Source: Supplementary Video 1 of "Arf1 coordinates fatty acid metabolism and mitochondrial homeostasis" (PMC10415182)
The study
The authors work mainly in budding yeast, with some experiments in a mammalian cell line, and ask what Arf1 does in mitochondrial dynamics and in fatty acid metabolism. They compare normal Arf1 with a temperature-sensitive mutant, arf1-11, at 23 °C and after a shift to 37 °C.

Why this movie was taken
It is the normal-Arf1, 23 °C condition in a set of four (normal or mutant Arf1, 23 or 37 °C). Living yeast cells express Arf1 fused to GFP (shown green) and the mitochondrial protein Tom70 fused to mCherry (apparently shown magenta; the colour key is not stated). It opens with a title card, followed by a two-colour view of several cells. The authors added the words "Fusion" (yellow) and "Fission" (white); yellow and white arrows mark events they scored as mitochondrial fusion and fission. Such movies were acquired over 2 min on a fluorescence microscope; the frame interval is not stated. The file has many repeated frames, so playback time is not real time. No scale bar is visible in the frames supplied.

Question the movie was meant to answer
How do mitochondria change over time in these cells, and where is Arf1 relative to any sites of fusion or fission?

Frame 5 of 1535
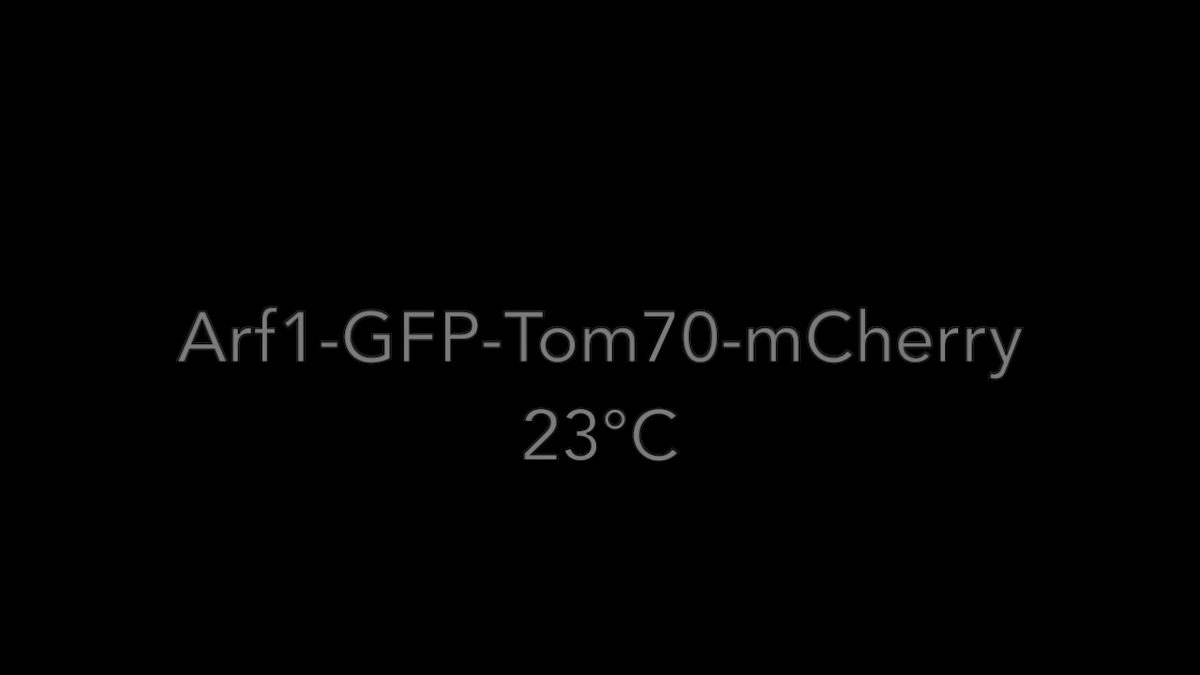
Budding yeast keep their mitochondria as a tubular network beneath the cell cortex, and its shape reflects a balance between fusion and fission. In yeast generally, Fzo1 and Ugo1 on the outer membrane and Mgm1 on the inner membrane join tubules, while the dynamin-related protein Dnm1, recruited through Fis1 and its adaptors, constricts and cuts them. Tom70, an import receptor of the outer membrane, carries mCherry here and so outlines each mitochondrion; a joined or broken outline would report outer-membrane continuity, not mixing of the matrix.

Arf1 is a small GTPase best known at the Golgi. When loaded with GTP, it inserts its myristoylated amphipathic helix into membrane and recruits COPI and other effectors; after GTP hydrolysis it returns to the cytosol. Arf1-GFP should therefore mark mostly Golgi puncta over a cytosolic haze, and the experiment asks whether some of that Arf1 meets mitochondria where they divide or fuse. Proximity alone would not prove that it acts there, since puncta and tubules are crowded in so small a cell.

The opening title names only the two reporters and 23 °C, the permissive baseline with normal Arf1. No cell is visible yet, so the state of the network and Arf1's position remain unknown.

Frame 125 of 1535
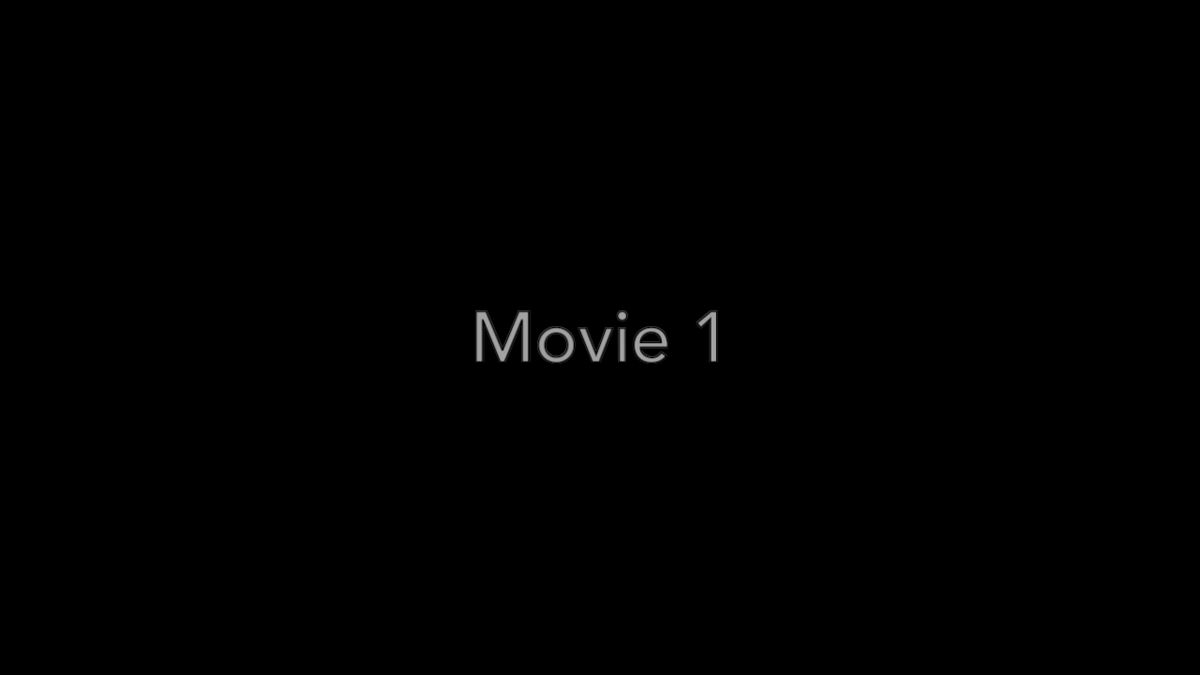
The cells have still not appeared: only title text is shown, so neither the mitochondrial network nor Arf1 can be assessed yet, and no biological time has passed.

When the yeast come into view, the evidence to look for is specific. A genuine fission should leave two Tom70-bearing ends that separate and then move independently, because a tubule that merely thins or tilts out of focus can look cut and later look whole. A genuine fusion should leave a continuous Tom70 outline whose parts move together afterwards, since two tubules that only touch or cross can look joined. For Arf1, the useful question is whether a punctum reaches the site before the membrane changes and stays there through it; in yeast generally, Golgi elements are scattered and mobile, so brief encounters with mitochondria are expected by chance.

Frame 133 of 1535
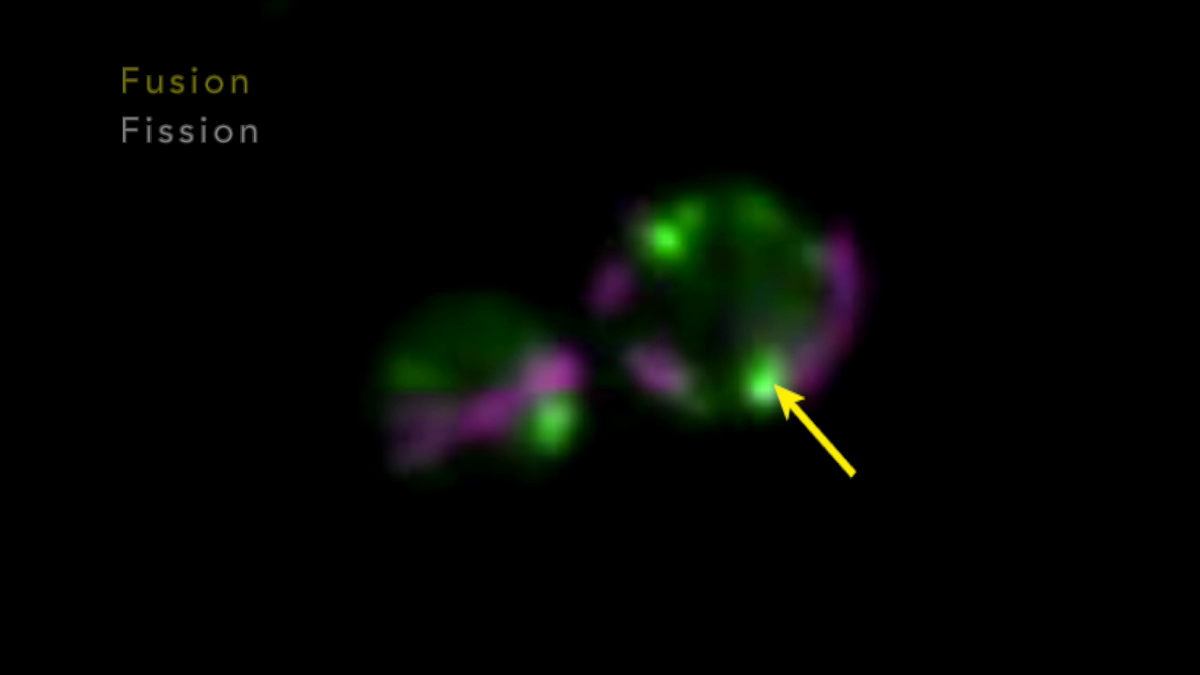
Both yeast cells hold their mitochondria near the cortex. In the arrowed cell, Tom70 marks a long curved tubule along one flank and shorter pieces on the side facing its neighbour, while the neighbour has a thicker tubule running across it. These pieces may still belong to one network, joined above or below the focal plane.

Arf1 is concentrated in a few bright puncta over a weak cytosolic haze, as expected if GTP-loaded Arf1 gathers on Golgi or endosomal membranes while the rest stays soluble. One punctum lies at the end of the long tubule, between it and a short piece, where the authors score fusion. Tom70 is not clearly continuous across that gap, so this may be the approach before joining; one time point cannot show fusion.

Arf1 is therefore near the marked site, but a punctum in the neighbouring cell also abuts a mitochondrion without being marked, so contact alone is not specific to fusion.

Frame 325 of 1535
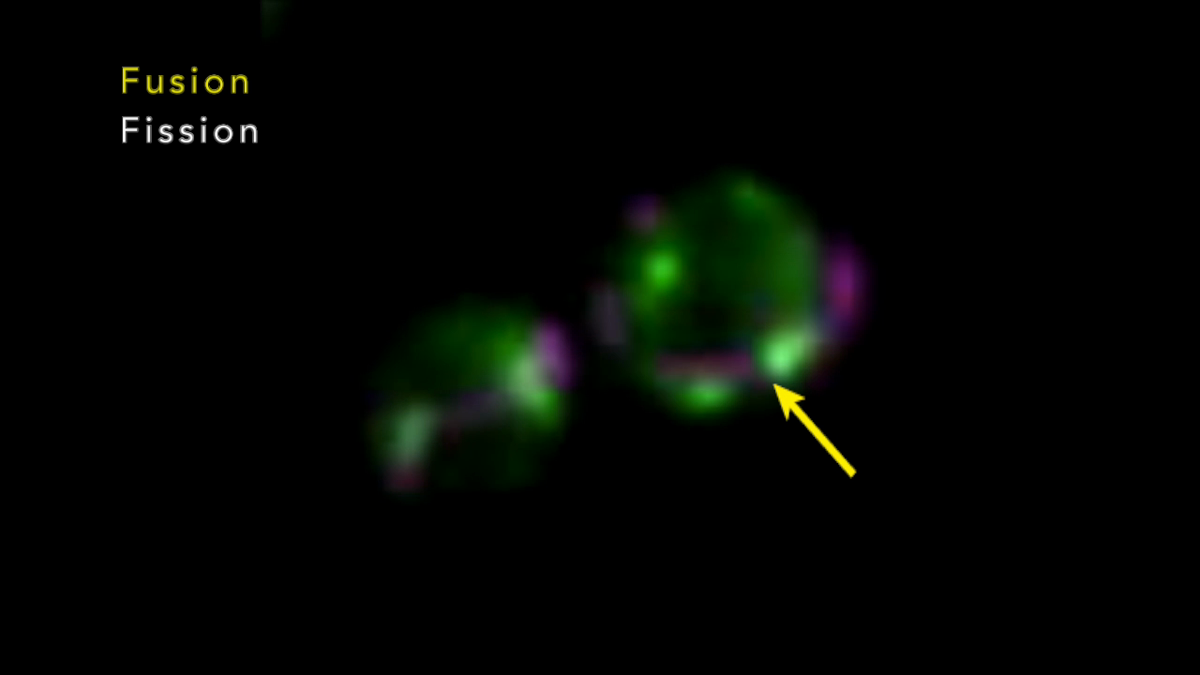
The arrowed cell closes the gap between two mitochondrial pieces, with Arf1 at the meeting point beforehand. The short piece near the neighbour shifts and lengthens along the cortex toward the flank tubule, gradually at first, and by now its Tom70 outline reaches the Arf1 punctum. The punctum held its place while the gap was open; only at the end does it shift toward the flank, where its pale signal suggests overlap with Tom70.

This order fits tethering followed by outer-membrane fusion, which in yeast needs Fzo1. Earlier yeast work linked Arf1 to Fzo1 turnover, so a local role is plausible but not shown here. The bright punctum covers the junction, so docking without fusion remains possible until the parts move together.

A second Arf1 punctum brightens beside the lengthening piece. In the neighbour, the tubule's middle becomes faint between two Arf1-rich ends, which could be thinning or loss of focus; no fission is established.

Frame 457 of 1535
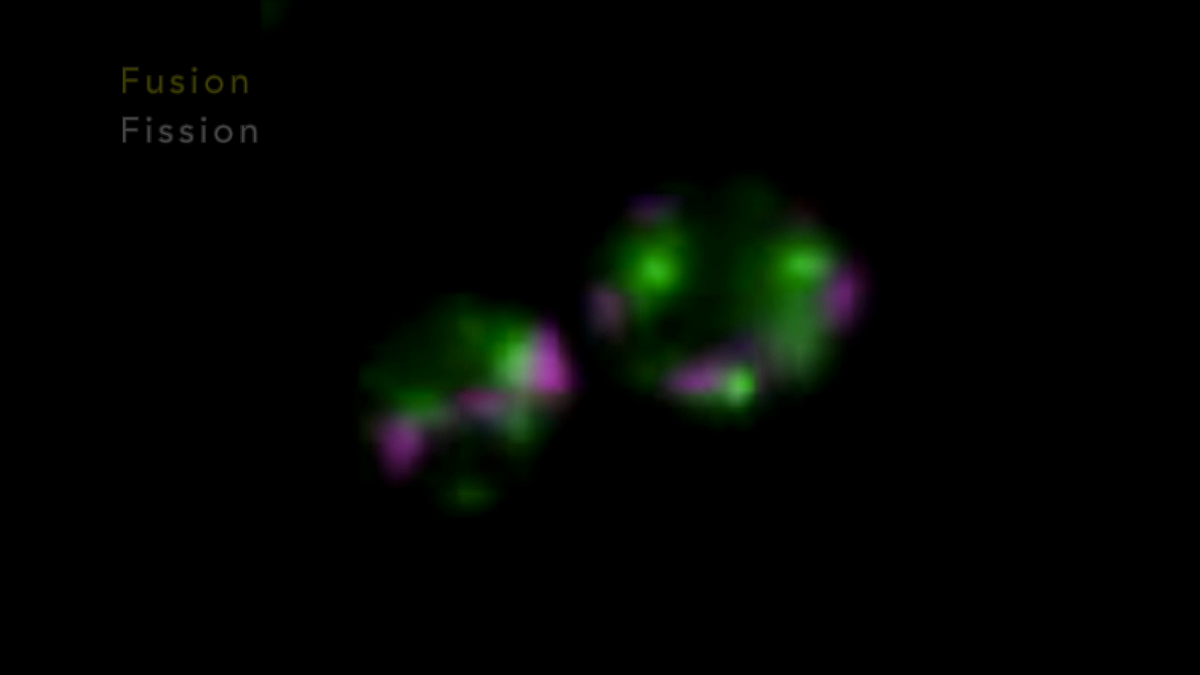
The scored fusion in the arrowed cell leaves a lasting Tom70 link between the two mitochondria. The lower piece swings its end into the Arf1-rich junction, and by about midway Tom70 is strong and unbroken from that piece into the flank tubule. The Tom70-rich stretch then moves away from the junction into the lower piece, which becomes more compact. The stretch left beside the flank dims to a little under half the piece's strength, but no dark gap like the earlier one returns. The bright Arf1 band there overlies this weaker link and can make it look like a gap. A continuous outline that persists while Tom70 shifts along it is what outer-membrane fusion should give; two overlapping tubules sliding past each other could still look similar, and fusion of the inner membrane is not reported.

The junctional Arf1 punctum fades once the link is made and leaves a diffuse band along the flank. Arf1 may have left the membrane after GTP hydrolysis, or its compartment may have moved out of focus. Another punctum ends up beside the lower piece where the link begins, and a third brightens beside the flank tubule, so contacts are changing beyond the scored site.

In the neighbour, Tom70 brightens again in mid-tubule, which argues against fission there.

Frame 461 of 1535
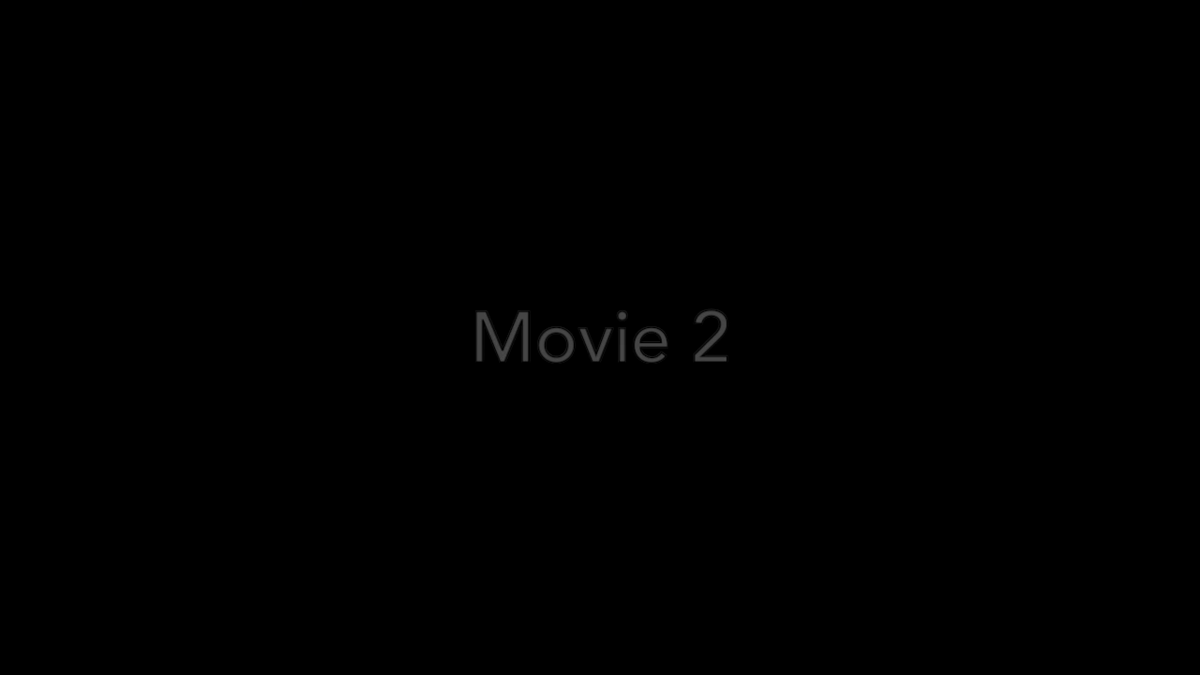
The yeast do nothing new here: the first recording ends and a title announces a second, so no biological change can be read across the cut. The last view was already fading out, so the overall dimming of both reporters there should not be taken as Arf1 leaving membranes or Tom70 being lost.

The first pair of cells therefore leaves the scored fusion fairly well supported. The lower mitochondrial piece and the flank tubule began with a clear gap between them, and a Tom70 link then lasted through nearly the whole second half of the recording, although it was thin at the end. No later view can show whether it would hold. Arf1 was bright at the junction before the link formed and faded there afterwards, so in this cell it is present for the joining but is not needed as a bright punctum to keep the parts together.

The next clip probably shows other cells in the same 23 °C condition. If Arf1 has a local role, a punctum should again be at the site before the outline changes; a single case cannot separate that from chance encounter.

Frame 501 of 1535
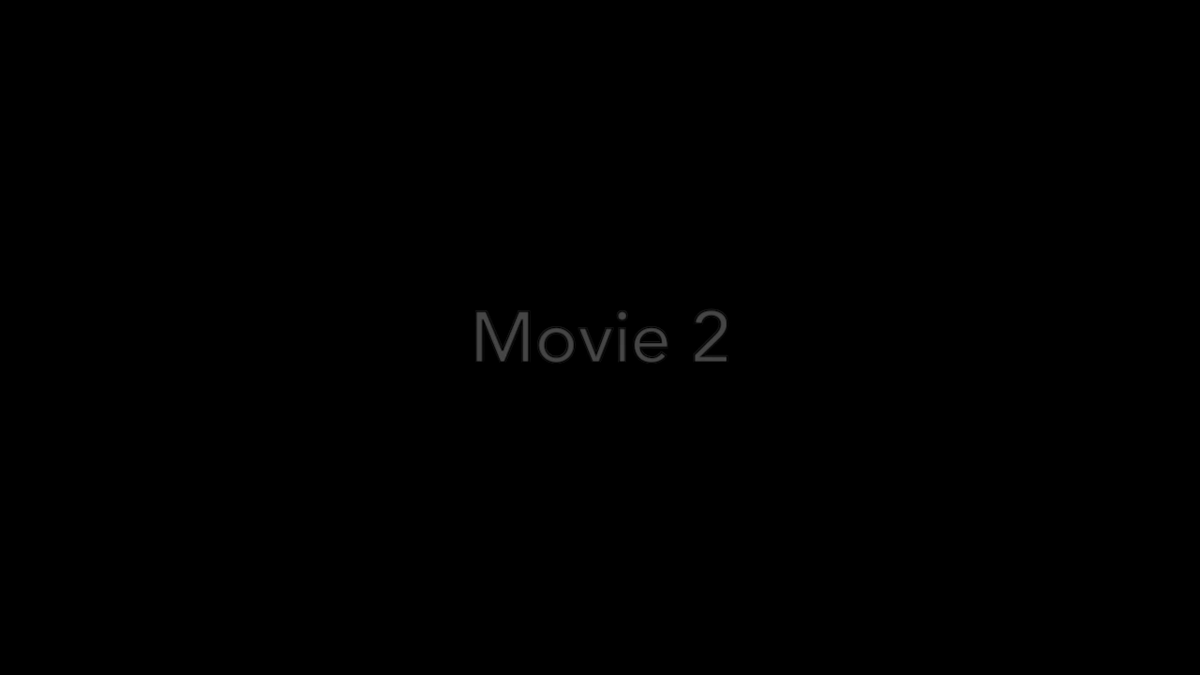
No yeast are in view during this interval, only the title of the second recording, so neither the mitochondria nor Arf1 can be followed.

The first recording does sharpen what to ask of the next cells. There, a mitochondrial end came up to an Arf1 punctum and a Tom70 link formed and lasted while the punctum faded, so the order of Arf1 arrival, joining and Arf1 loss is worth comparing. In yeast generally, mitochondria are moved and anchored along actin and the cortex, which can bring tips together or pull them apart without any membrane merging. Convincing fusion would need the Tom70 outline to stay continuous while both parts move together; convincing fission would need an initially continuous tubule to yield two ends that separate. Arf1 at such a site would mean more if unmarked stretches of mitochondria met puncta less often.

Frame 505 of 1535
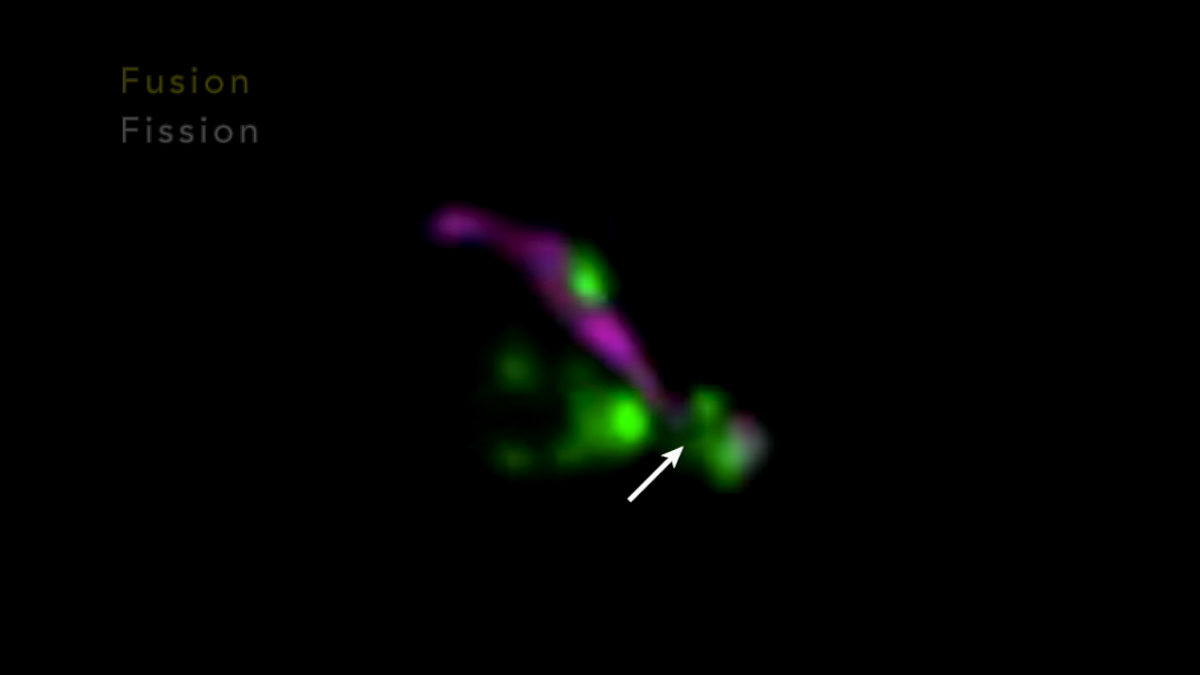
The yeast cell in this second recording appears with a long mitochondrion that tapers to a faint thread at the site the authors score as fission. Beyond that thread lies a small Tom70-bearing piece that largely overlaps Arf1. The two may still be joined by a thin bridge, already separated, or connected out of focus. A taper like this fits a tubule being narrowed, which in yeast is completed by Dnm1 assembling around it, but pulling along actin could also stretch it; no cut has been seen yet.

Arf1-rich compartments flank the narrow stretch, one large and bright on the near side and a cluster on the far side, while the thread itself carries little Arf1. Another punctum sits against the thicker, unmarked middle of the tubule, so contact is again not confined to the scored site. The clip is still fading in, so early brightening would not mean recruitment.

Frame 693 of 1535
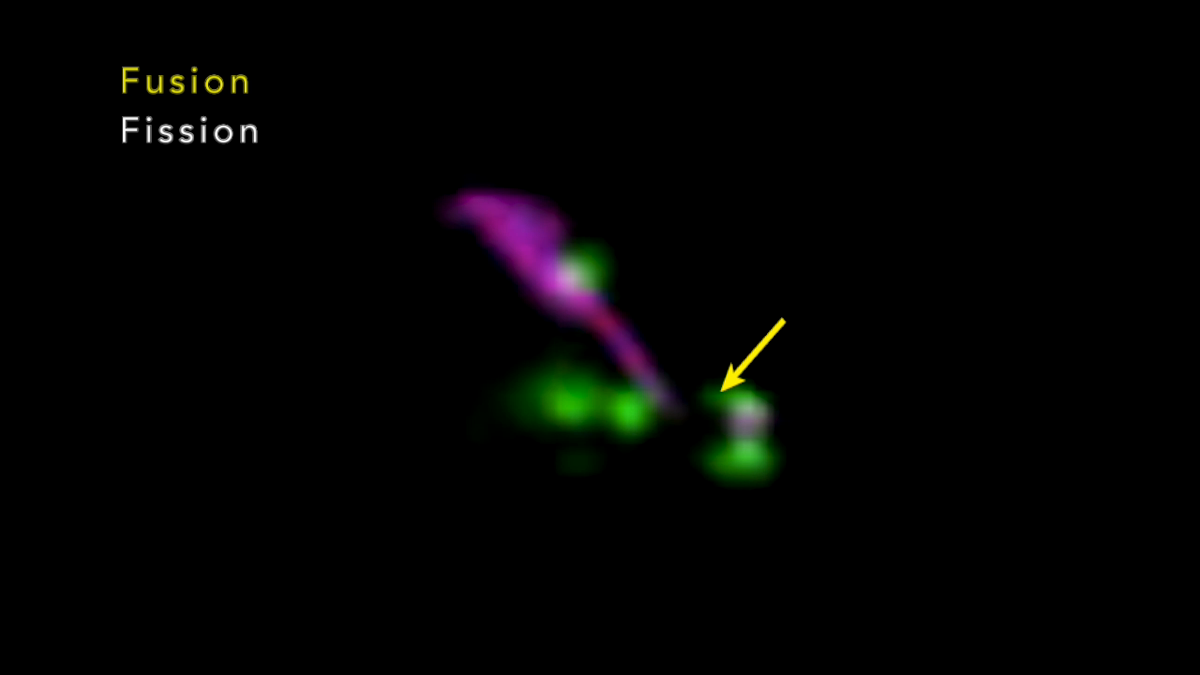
The mitochondrion first makes and then loses a thin Tom70 link to the small piece, so the scored fission is the parting of a connection that was visible only briefly. At first the thread stops short of the piece; Tom70 then strengthens in it until tubule and piece are continuous for several images around the middle of the interval. After that the thread thins, a faint trace flickers once, and a dark gap opens and stays. The tubule's tip draws back only slightly while the small piece shifts and reshapes beyond it, as expected of two separate ends. Dnm1 scission would explain this, and so would a brief contact that slid apart or a thread too thin to detect.

Arf1 flanks the break throughout, with the near-side punctum beside the tapering tip and the far-side cluster resolving into two puncta around the small piece. Meanwhile the mid-tubule punctum moves into overlap with Tom70 and no cut follows there, so Arf1 contact does not by itself predict division. Tom70 also gathers at the tubule's far end as the stretch toward the break narrows, probably by redistribution or tilting.

Fusion is now scored near the same site, but the gap is still open.

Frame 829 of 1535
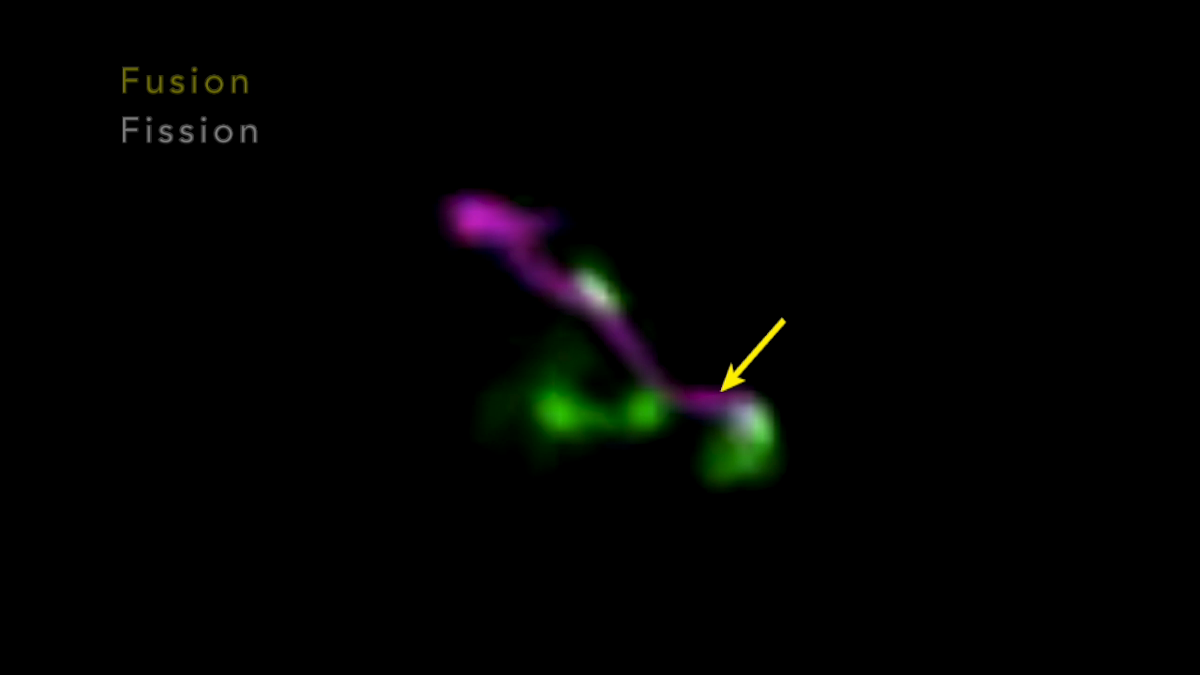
The mitochondrion re-establishes a link to the small Tom70-bearing piece, and this time the join lasts. Its tip first pushes past the near-side Arf1 punctum as a faint bulge, then a thin Tom70 bridge spans the gap. The bridge strengthens toward the small piece and stays continuous to the end. Tip extension along actin followed by Fzo1-dependent outer-membrane fusion would probably give this sequence. Like the join in the first cells it persists, and here the gap beforehand is clear of overlying Arf1, although the two parts move too little to show that they travel as one. Because the link returns along nearly the same path, it also weakens the earlier fission: a thread may have thinned below detection and refilled.

Arf1 is on both sides before the bridge forms. The near-side punctum stays where the tubule bends, while the far-side puncta merge into a cap over the small piece. Arf1 is thus in place for fusion as it was for the apparent fission, so its presence does not set the outcome. The mid-tubule punctum still overlaps Tom70 without a break.

